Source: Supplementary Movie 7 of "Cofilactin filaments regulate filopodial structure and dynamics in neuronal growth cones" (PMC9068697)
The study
The authors combine cryo-electron tomography, immunofluorescence and live imaging of growth cones of cultured rat hippocampal neurons to ask how the actin-binding proteins cofilin and fascin relate to the structure and movement of filopodia, the thin actin-filled protrusions at the growth cone edge.

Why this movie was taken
It is part of the live-cell description of filopodial behaviour. It is a zoomed-in crop on filopodia from a larger movie of a whole cell. The neurons (from E18 rat embryos) were transfected with EGFP-cofilin and tdTomato-Lifeact, a small peptide that binds F-actin; no other treatment is described. Colours are pseudocolours: Lifeact is green and cofilin is red, so overlap looks yellow. Single panel, Zeiss LSM980 Airyscan 2, 40x dipping objective, room temperature. The whole-cell movie was taken at one image every 3 s for 10 min; this crop has 49 frames (about 2.4 min if every image is kept). No clock or scale bar is visible in the frames seen.

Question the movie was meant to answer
How do the shape and position of a filopodium, and the cofilin and F-actin signals along it, change over time?

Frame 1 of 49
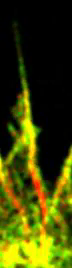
The growth cone of this hippocampal neuron explores its surroundings with filopodia, membrane fingers stiffened by bundled actin filaments. In filopodia generally, filaments add subunits at their tip-facing barbed ends, fascin crosslinks them, and retrograde flow carries the bundle rearward, where older, ADP-rich actin is a better substrate for cofilin. Cofilin binds cooperatively, shortens the filament's helical twist and can sever it; in other work, that altered twist fits poorly with fascin bundling. The movie asks whether cofilin's place along the shaft relates to how the filopodium bends, shifts or changes length.

At the start, the central filopodium is extended and already divided along its length. Its thin distal part carries weak, mostly Lifeact signal, its middle carries both markers, and its proximal shaft, just outside the actin-dense growth cone body, holds a stretch where cofilin strongly dominates. A neighbouring filopodium is also cofilin-rich proximally, which fits binding to older actin. Low Lifeact there need not mean lost F-actin, because cofilin-decorated filaments bind Lifeact poorly. The shaft curves gently near this stretch, perhaps where its mechanics change. Short side protrusions and a joining strand at mid-shaft suggest branching or contact with a neighbour. One frame cannot show whether the filopodium is growing, retracting or pivoting.

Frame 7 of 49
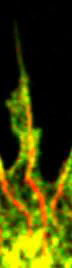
The central bundle is already moving rearward over these roughly 18 s, while the filopodium keeps the same reach. A cofilin-rich segment on the shaft beyond the side protrusions shifts toward the growth cone, and its distal edge moves back with it instead of advancing. Retrograde flow is therefore probably carrying decorated actin inward while the tip adds new actin at a similar rate. Within this moving segment cofilin also gains a little on Lifeact, which suggests some new binding there. The proximal cofilin-rich stretch runs slightly deeper into the growth cone, as transport alone could produce. Lifeact-rich actin around the middle may hide a connection between the two.

The gentle proximal curve sharpens into a kink at the distal end of the strongest cofilin stretch, and the kink shifts slightly rearward. Rearward flow pushing the bundle against a more flexible segment could buckle it, but sideways pull through the strand to the neighbour is also possible. That neighbour bends more sharply near its base too, along its own cofilin-rich stretch.

Beside the shaft, the short side finger merges into a thin, Lifeact-containing veil that widens and ruffles, suggesting local actin-network remodelling rather than simple branching.

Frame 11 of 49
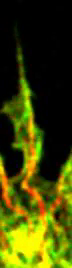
The central filopodium's shaft is being carried rearward while its tip nearly holds its place, over about 12 s if every image was kept. The kink, the distal edge of the shaft's cofilin segment and the corner of the side veil all shift toward the growth cone, whereas the faint tip retreats little, if at all. This fits retrograde flow roughly balanced by assembly at the tip. The cofilin edge is therefore probably riding on the moving bundle here, not advancing toward the tip.

The kink tightens as it moves back and sideways toward the neighbour, which favours compression buckling the bundle. The strand to that neighbour stays attached, so a pull remains possible.

Deeper in, the central bundle and that neighbour lose their strong cofilin predominance near the dense actin, perhaps through severing and disassembly, though overlapping actin could mask them. The veil narrows along its proximal part, while Lifeact strengthens in a strip on the opposite side of the shaft, showing continued local actin remodelling.

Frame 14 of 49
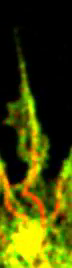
The central filopodium has begun to shorten slightly as its shaft keeps moving rearward, about 9 s later. Its faint tip slips back by only a fraction of the distance the kink moves, so tip assembly probably still offsets most of the retrograde flow, although the dim signal makes the tip hard to place.

The base of the kinked segment stays nearly fixed while the kink approaches it, folding the cofilin-dominated stretch more sharply sideways. The shaft beyond bows the opposite way. This S-shape favours compression of a locally compliant bundle; the connecting strand still joins the shaft distal to the bend's apex, which makes a direct pull less likely as the sole cause.

The distal cofilin-rich edge also recedes, leaving a more Lifeact-rich shaft. This fits rearward transport with little new cofilin binding distally. Both side veils move rearward too, and the formerly bright Lifeact strip spreads into a dimmer, ruffling flap, continuing its actin remodelling.

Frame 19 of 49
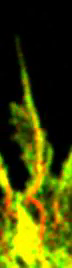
The central filopodium keeps shortening over about 15 s, if every image was kept. Its faint tip and its kink retreat by similar distances, so tip assembly probably still lags behind rearward flow.

The bundle now seems to be coming apart at the kink. A Lifeact-rich strand slides down the side of the shaft, overshoots the bend and meets a bright actin spike growing out from the dense growth cone body, while the cofilin-dominated segment still curves away separately. Briefly the kink looks forked, as if some filaments keep moving straight back while others stay joined to the decorated segment. Partial severing or loss of crosslinks at the bend could do this, but a separate filament bundle lying alongside is also possible, and the main shaft still appears continuous.

The strand to the neighbour fades into this rearrangement, and that neighbour's cofilin-rich base loses its clear link to the body, consistent with disassembly there. The veil fills its central gap, continuing its remodelling.

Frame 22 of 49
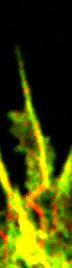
The central filopodium keeps retracting, but its proximal bundle now folds instead of feeding straight into the growth cone. Over about 9 s, its faint tip and side veil move rearward by similar amounts, while the lower kink shifts only about half as far. The difference is taken up by a second bend just distal to the kink, where a gentle curve tightens into a sharp corner and leaves the base Z-shaped. The shaft beyond straightens as the corner forms, as if bending becomes concentrated at a weak hinge.

That corner becomes a marker boundary, with mixed Lifeact and cofilin distally and more cofilin-dominated actin proximally. In other work, such boundaries are mechanically weak and prone to severing (PMC7961102), so a break may follow, though the shaft still looks joined.

The forked kink does not persist, weakening my earlier suggestion that the bundle was coming apart. Instead, the actin spike from the growth cone body now joins the neighbouring filopodium, probably giving it a renewed actin link.

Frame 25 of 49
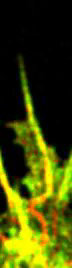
The central filopodium keeps retracting, with its straight shaft moving rearward almost as a rigid rod into a hinged base. Over about 9 s, the tip, side veil and upper corner move back by roughly similar amounts, while the lower kink moves about two thirds as far. The short segment between the two bends keeps its length and swings more crosswise, so the Z folds more tightly. Rearward force is probably being taken up by rotation at the bends, rather than by loss of bundle.

No break appears at either bend. The mixed signal now rounds the upper corner, weakening my earlier view of that corner as a sharp marker boundary; strong cofilin dominance persists mainly proximal to the lower kink.

The veil's distal edge draws into a point, while Lifeact-rich lobes spread from its proximal part and between the shaft and the neighbour on the opposite side, suggesting local assembly. The other neighbour's thick actin root narrows as dense actin recedes into the growth cone.

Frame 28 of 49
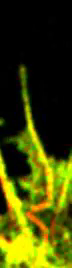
The central filopodium is still being drawn in by folding at its base, and the folding now reaches deeper. Over about 9 s, if every image was kept, its tip and upper corner retreat by similar amounts and its lower kink by less. The crosswise segment keeps its length, again favouring rotation over shortening there. Proximal to the lower kink, the smoothly curved, cofilin-dominated stretch straightens and turns at a sharper bend near the growth cone body, making a third hinge.

Cofilin now dominates the crosswise segment up to the upper corner, through new binding or relative loss of Lifeact, so that corner again resembles a marker boundary, as I first suggested. The lower kink looks pinched, perhaps an early break, but one frame cannot separate this from weak signal.

Lifeact-rich actin fills the gap between shaft and one neighbour, forming a web. A thin cofilin-rich strand also trails inward from that neighbour's base, so some of its older actin probably persists. The central tip looks blunter, possibly as membrane gathers during retraction.

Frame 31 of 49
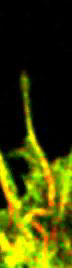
The central filopodium's bundle appears to come apart at the upper corner, where its straight distal shaft meets the crosswise segment. Over about 9 s the join there weakens, and in the latest image its cofilin signal falls close to that of the surrounding web, though one image cannot show that the gap lasts. Just distal to it, cofilin gains on Lifeact along the shaft as the crosswise segment becomes more mixed. In other work, filaments sever at the edges of cofilin-decorated stretches, more readily at the pointed-end edge (PMC7961102), which in a filopodium faces the growth cone. New binding next to the hinge could therefore help break it.

The lower kink stays pinched but keeps most of its cofilin signal, so the early break I suggested there is not established. The segments on either side fold into a tight hairpin that meets bright actin at the root of the neighbour, where overlap could hide a break or a new attachment. The root itself thins and bends just distal to this meeting point.

The tip's retreat slows and the tip swells, supporting membrane gathering there. The other neighbour's cofilin-rich strand fades into patches, probably through disassembly.

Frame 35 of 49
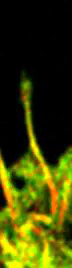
The break at the upper corner lasts, leaving the central filopodium's distal shaft without a visible bundle link to its folded base. Over about 12 s, the gap persists and the crosswise piece's freed end tips rearward. The piece's other end dims where it meets the bright actin at the neighbour's root but does not clearly separate, so whether the lower kink has also broken stays open. Farther in, the proximal cofilin-rich stretch thins in its middle and leaves a patch, probably through disassembly.

Cofilin increasingly dominates the shaft just distal to the break, and this decorated stretch lengthens from a short end zone to roughly three times that length, consistent with continued binding there. The shaft still moves rearward, only somewhat more slowly than before, perhaps pulled through the surrounding actin web, which now nearly fills the space beside one neighbour.

The outermost tip nearly stops while the swelling below it slides back and gains a cofilin-rich patch. Since the shaft keeps moving away from it, the faint Lifeact-containing thread left ahead could be new tip actin, residual tip actin or stretched membrane.

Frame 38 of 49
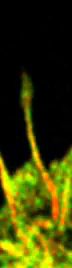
The central filopodium's detached shaft keeps moving rearward over about 9 s, if every image was kept, and cofilin decoration advances toward its tip. The cofilin-dominated stretch lengthens distally even as its broken end slides back beside the crosswise piece, and the shaft beyond shifts from mixed signal toward cofilin. Transport alone would carry that boundary rearward, so new binding, or falling Lifeact as sites are occupied, is likelier. No further break appears.

The edge of the actin web recedes with the shaft, consistent with the web pulling it. The web's last large hole narrows to a slit and closes, probably through local actin assembly or inward flow.

The outermost tip holds nearly still while the swelling draws out into a spindle. Slow tip assembly could do this, but so could membrane adhering or stretching there, so regrowth is not established.

The crosswise piece dims and becomes patchier, consistent with disassembly, while one neighbour's proximal shaft becomes less cofilin-dominated.

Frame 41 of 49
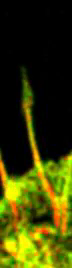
The central filopodium's two ends now move apart. Over about 9 s, if every image was kept, its broken base rides rearward alongside the crosswise piece, consistent with both being carried by the same flow, while the tip advances slightly. The swelling narrows into a tapered, faintly Lifeact-positive thread, and cofilin remains at its base. Slow actin assembly at the tip looks more likely than before, though stretched, adherent membrane is not excluded.

The strongest cofilin stretch moves back with the broken end, so the tipward advance I described earlier does not clearly continue. The crosswise piece persists as a cofilin-rich arc, weakening my view that it was steadily disassembling.

Lifeact-rich web fills the notch between the shaft and the neighbour beside its broken end, whose own inner end gains cofilin. The opposite neighbour concentrates both markers in a bright knot at the web's edge. Its shaft bends there, and its thin, cofilin-dominated inner part loses clear contact with the body, possibly an early break like the central filopodium's.

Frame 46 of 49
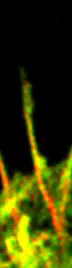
The central filopodium holds its tip almost still over about 15 s, while its broken base keeps sliding rearward, so the surviving filopodium lengthens from its base end. The slow tip advance I described earlier hardly continues. The cofilin-dominated stretch next to the break also lengthens, because its distal edge stays roughly in place as the bundle slides back, which points to further binding along the shaft. The tapered distal part fills into a longer, Lifeact-positive cylinder, and a small cofilin-containing patch appears near its outer end. Actin or membrane may be redistributing there, with cofilin able to reach filaments near the tip as well as older proximal ones.

The cofilin-dominated base converges with the inner end of the neighbour beside it. This could form a shared bundle, though overlap is possible. The crosswise piece shrinks and dims, restoring support for disassembly.

A thick bundle rich in both markers extends steadily forward from the growth cone body, probably through local assembly, although sliding could contribute. Beside it, the opposite neighbour's bright knot moves rearward and spreads into oblique strands, while its inner cofilin-rich thread shortens to a patch, consistent with severing and loss. Lifeact-rich web also pushes a small lobe outward along the central shaft.

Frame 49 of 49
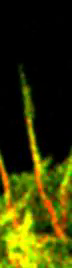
The central filopodium ends the movie still polarised: its tip holds or creeps forward while its actin slides rearward, over about 9 s if every image was kept. The Lifeact-positive cylinder and the weak cofilin patch at its outer end slip back, so the thin thread ahead lengthens. Tip assembly roughly matching or slightly exceeding retrograde flow fits best, though stretched membrane remains possible.

The cofilin-dominated base slides farther inward and sideways past the neighbour's fading inner end, weakening my suggestion of a shared bundle. A slight bend also develops along this stretch, consistent with renewed compression, but no new break appears. The crosswise piece persists, so its disassembly is not steady.

The opposite neighbour's shaft, knot and inner cofilin patch move rearward together and look joined by a thin strand, so I overstated severing and loss there. The thick bundle still advances, but slowly, and tapers, while the web's small lobe thins into a finger, suggesting continued actin remodelling.

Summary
A filopodium's reach depends on tip assembly, rearward flow of its bundle and what happens at its base. The crop keeps every image of the whole-cell movie (3 s each). At the start, the central filopodium was extended, with cofilin dominating its proximal shaft and weak, mainly Lifeact signal distally. Over the first 40 s, the bundle and its cofilin-rich segments moved rearward and the proximal shaft buckled into a kink, while the tip barely retreated. From about 40 to 90 s, the tip retreated clearly and the base folded into a Z, its fairly straight segments rotating about sharp bends. The lower kink became pinched at about 80 s, and at about 90 s a lasting gap opened at the upper corner, parting the distal shaft from its folded base. The tip's retreat stopped at about the same time. The shaft kept sliding rearward to the end (144 s) while the tip held and then crept forward, so the surviving piece lengthened by roughly a quarter. Lifeact-rich web meanwhile filled much of the space between the filopodia.

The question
Mostly answered for this filopodium. It bent, shortened, broke within its cofilin-rich base and then held its reach. Cofilin stayed concentrated proximally, and that region held the bends and the break (frames 7 to 35), while the less decorated shaft stayed fairly straight. Decoration moved with the bundle (frames 1 to 14) but also changed locally: cofilin came to dominate the shaft next to the break (frames 31 to 38), and this stretch roughly doubled in length between frames 35 and 49. Lifeact generally dominated distally. The movie cannot show that cofilin caused bending or severing: Lifeact competes with cofilin for filaments (PMC7717565), a gap could be filaments leaving focus, a second break at the lower kink is unproven, and this is essentially one filopodium.

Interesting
First, the base retracted by folding at discrete hinges and then parted at one. In other work, cofilin-decorated filaments bend more easily and sever at the edges of decoration (PMC7961102), and cofilin clusters displace fascin from bundles (PMC10949937). Decoration may therefore weaken a bundle that rearward flow compresses. I am fairly sure of the folding and the gap, unsure of their cause. In another filopodium from this study (Supplementary Movie 8), a bent, cofilin-rich base straightened with little loss of reach, so such bends need not end in collapse. Imaging fascin with cofilin, then repeating with non-phosphorylatable or inactive cofilin, would test this.

Second, the shaft kept moving rearward, only somewhat more slowly, after losing its visible bundle link, as the web edge on one side receded with it (frames 35 to 41). Flow may grip filopodia sideways through the network. Confidence is moderate, since a thin link could be missed. Speckle imaging of actin, with myosin II or Arp2/3 inhibition, or laser-cutting the base, would help.

Third, the tip's retreat stopped as the bundle parted, and the tip later crept forward while a swelling became a cylinder with a weak cofilin patch near its outer end (frames 31 to 49). Because the shaft still slid rearward, something was being added or stretched distally. Severing might relieve rearward pull or supply monomers to the tip. This is speculative, as the timing comes from a single event. Photobleaching actin, with tip-protein and membrane markers, would separate assembly from membrane stretching.

